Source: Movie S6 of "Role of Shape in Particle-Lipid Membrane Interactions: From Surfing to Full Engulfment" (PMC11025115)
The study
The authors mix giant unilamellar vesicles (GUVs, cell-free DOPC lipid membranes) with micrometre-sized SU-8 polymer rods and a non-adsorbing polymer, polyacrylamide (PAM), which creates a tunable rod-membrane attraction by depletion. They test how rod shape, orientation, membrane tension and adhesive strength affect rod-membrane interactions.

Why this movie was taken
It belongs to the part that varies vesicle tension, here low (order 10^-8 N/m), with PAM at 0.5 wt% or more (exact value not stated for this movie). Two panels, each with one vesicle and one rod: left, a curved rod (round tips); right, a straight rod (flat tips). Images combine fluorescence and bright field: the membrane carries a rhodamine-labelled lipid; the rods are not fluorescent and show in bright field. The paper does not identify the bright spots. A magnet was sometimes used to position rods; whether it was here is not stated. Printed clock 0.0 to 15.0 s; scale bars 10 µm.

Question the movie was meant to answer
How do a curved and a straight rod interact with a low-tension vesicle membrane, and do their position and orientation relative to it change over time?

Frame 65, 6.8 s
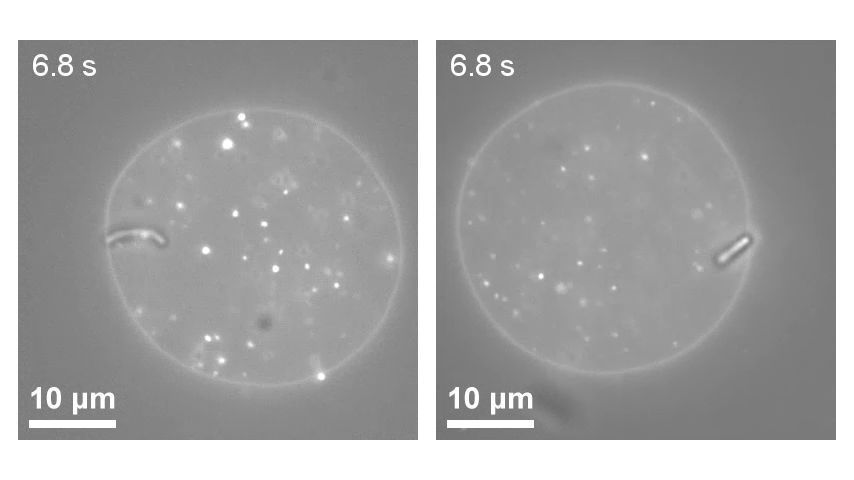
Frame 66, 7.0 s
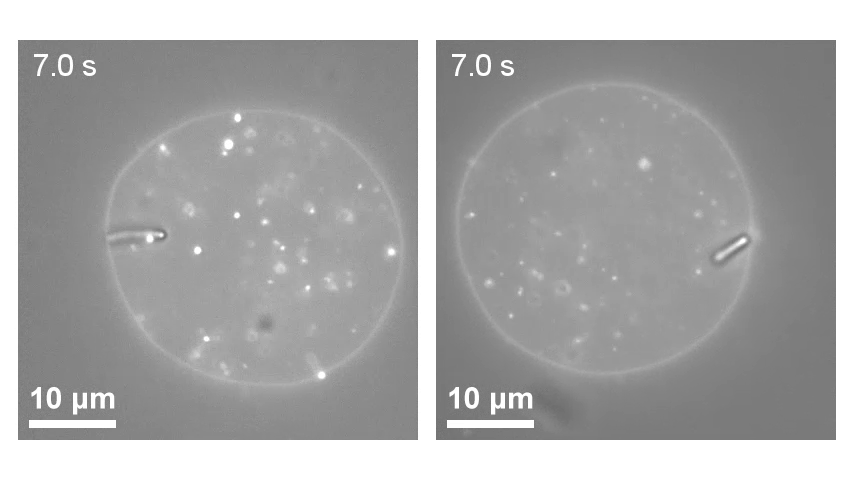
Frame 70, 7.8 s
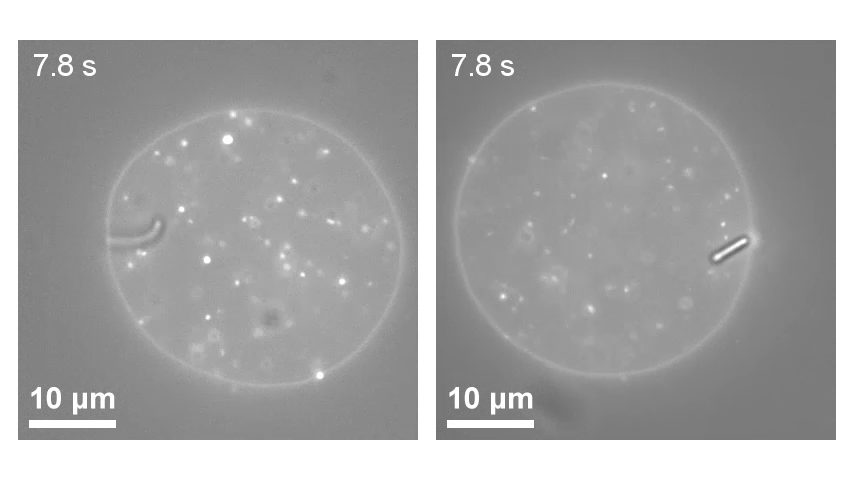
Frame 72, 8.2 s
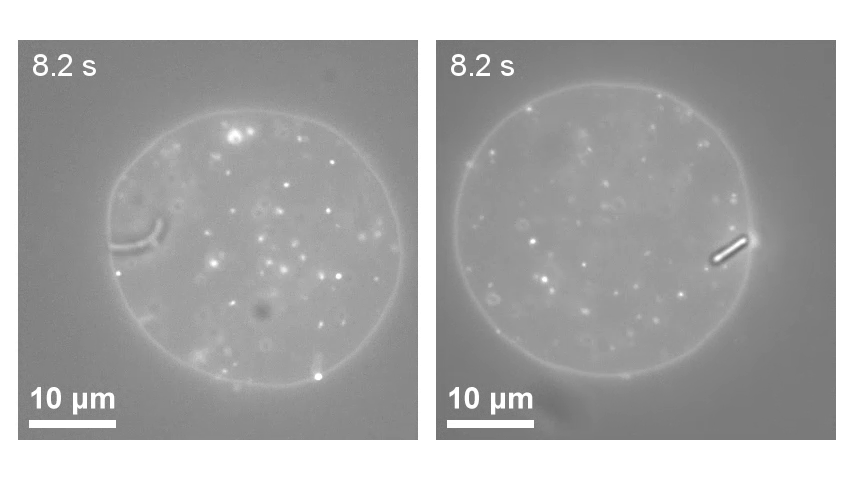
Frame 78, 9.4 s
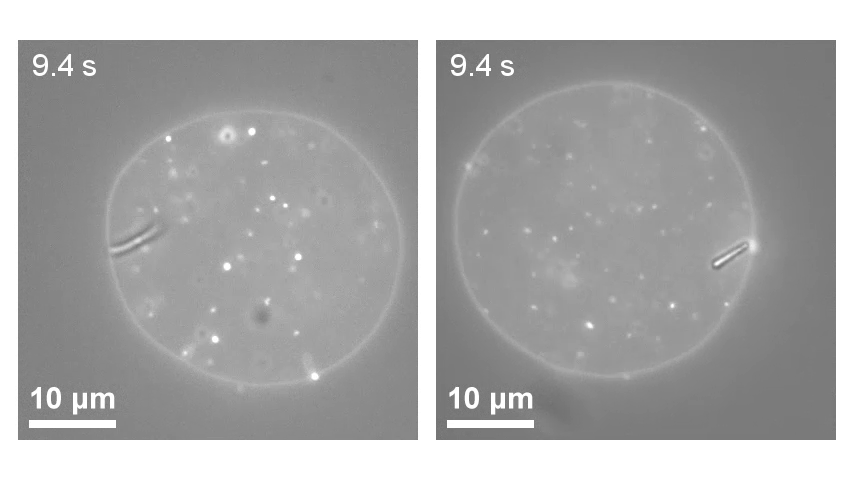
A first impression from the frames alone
The held curved rod passes edge-on twice while its outer tip stays at the wall. Frames: the arch seen at entry flattens at 7.0 s, reappears curved the opposite way by 7.6-8.2 s, then opens and bends gently back at 10.4-10.6 s. A stiff SU-8 rod cannot reverse its bend and a focus shift cannot mimic that, so it rolled about its length. Inference: a fluid coat joined through a mobile neck would act as a swivel. The fast first roll may release torque stored during asymmetric wrapping, whereas the later one looks more thermal.

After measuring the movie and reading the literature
An engulfed curved rod rolls at its neck
In one recording, a rigid curved rod swallowed by a floppy lipid vesicle kept its outer tip at the wall and rolled about its length until its bend faced the opposite way, at a rate that thermal jiggling alone could give.

What is missing first: no gel-phase membrane, no magnet comparison, no three-dimensional tracking and no free rod were available, so the cause of the motion is untested. What follows rests on one engulfed curved rod.

A rigid curved rod is a useful reporter: a straight rod looks the same however it spins about its length, but an arc shows its roll as a change in projected bend. In the left vesicle of Movie S6, the rod arches upward by 1.18 µm just after engulfment and downward by 1.32 µm 1.4 s later, with similar chord and length, and is almost straight in between (rescaled with the bar). A stiff rod can do this only by rolling about 150°. Its outer end stays at the wall by eye. The second passage is weak: the bend opens, recovers, then crosses edge-on by about 12° in one frame before tilt makes the sign unusable.

The reader missed two things. The rod had already rolled from arched to edge-on outside the vesicle, and it swung back to an arch during entry. Reversals appear in 2 of 5 other movies: S5, between widely spaced frames, and S2, where the rod is held only by its tip. Rolling is therefore not special to the engulfed state.

Is a stored torque needed? With the published radius of 0.2 µm and the measured arc, a bare rod should roll with a diffusion coefficient of about 0.13-0.74 rad²/s. The engulfed rod gives 0.34-0.54, or 0.23-0.32 without its first three frames. Thermal noise is therefore sufficient to within a factor of a few; the prediction is too broad to be a sharp test. Against it, the biggest steps, about 44° and 55°, cluster at entry, and the larger is 2-4 times the expected thermal step. Wrapping torque or flow during entry could do that; one event cannot separate them.

The swivel made by a fluid coat and neck is compatible but only inferred. The magnet was removed upon contact, which weakens it as a cause after entry, though it may explain the roll before.

The paper plots tilt and distance, and Figure 2c stops before the reversal; I found no roll in the parts read. The nearest opened study, PMC10214445, followed tilt of axisymmetric dumbbells and ascribed it mainly to thermal fluctuation. What remains new is small: a visible half-turn of one engulfed curved rod, and a rough rate that could be used to measure coat and neck friction.

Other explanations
1. Release of stored wrapping torque (reader's idea), about 12%. For: the largest steps fall at 6.2-7.0 s. Against: 1 event, and the roll went one way and then back within 0.8 s. Untested: more entries of curved rods.
2. Flow or vesicle recoil during entry, about 10%. It would fit the same early steps; not separated from rival 1.
3. Magnet, about 6% for the engulfed phase. For: a dark dot in the rod resembles the embedded iron-oxide particles described. Against: the Movie S6 caption says the magnet was removed upon contact; the moment is not marked. It could explain the roll before contact.
4. Elastic shape change or focus artefact, under 2%: excluded by mirror arches of similar length.

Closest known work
Nearest opened: PMC10214445 (passages read). Dumbbells wrapped by GUVs, tilt followed, reorientation put down mainly to thermal fluctuation. Same: thermal reorientation of an anisotropic particle at a GUV. Differs: the dumbbell is axisymmetric, so roll is invisible. Left as new: one visible roll of a curved rod after engulfment and a rough rate.
PMC11025115 (opened): same recording; tilt and inferred neck, no roll in the passages read.
PMC5638882 (passages read): gold nanorods in endocytosis lose rotational freedom; reports long-axis azimuth and elevation, not roll, in living cells.
PMC6334941 (not opened; abstract opening): theory of a solid particle's mobility along a fluid membrane tube.
PMC10372639, PMC12636076 (not opened; abstract openings): wrapping of microgels and small GUVs.
Thermal roll of non-axisymmetric colloids is established knowledge; a check found no direct match.

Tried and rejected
Repeated or spliced frames: none. Focus or contrast flip as the cause: rejected. Second full edge-on passage: only 12° in one frame, then tilt. Bend sign after 10.8 s: not used. Automatic tracker: failed in several frames outside, ignored there. Scale errors of mine: 9.4 px/µm and 4.7 px/µm, corrected to 8.7. First thermal estimate with assumed radii: replaced with the published 0.2 µm radius and arc shape. Two searches were refused at the call limit, so the literature check is incomplete.

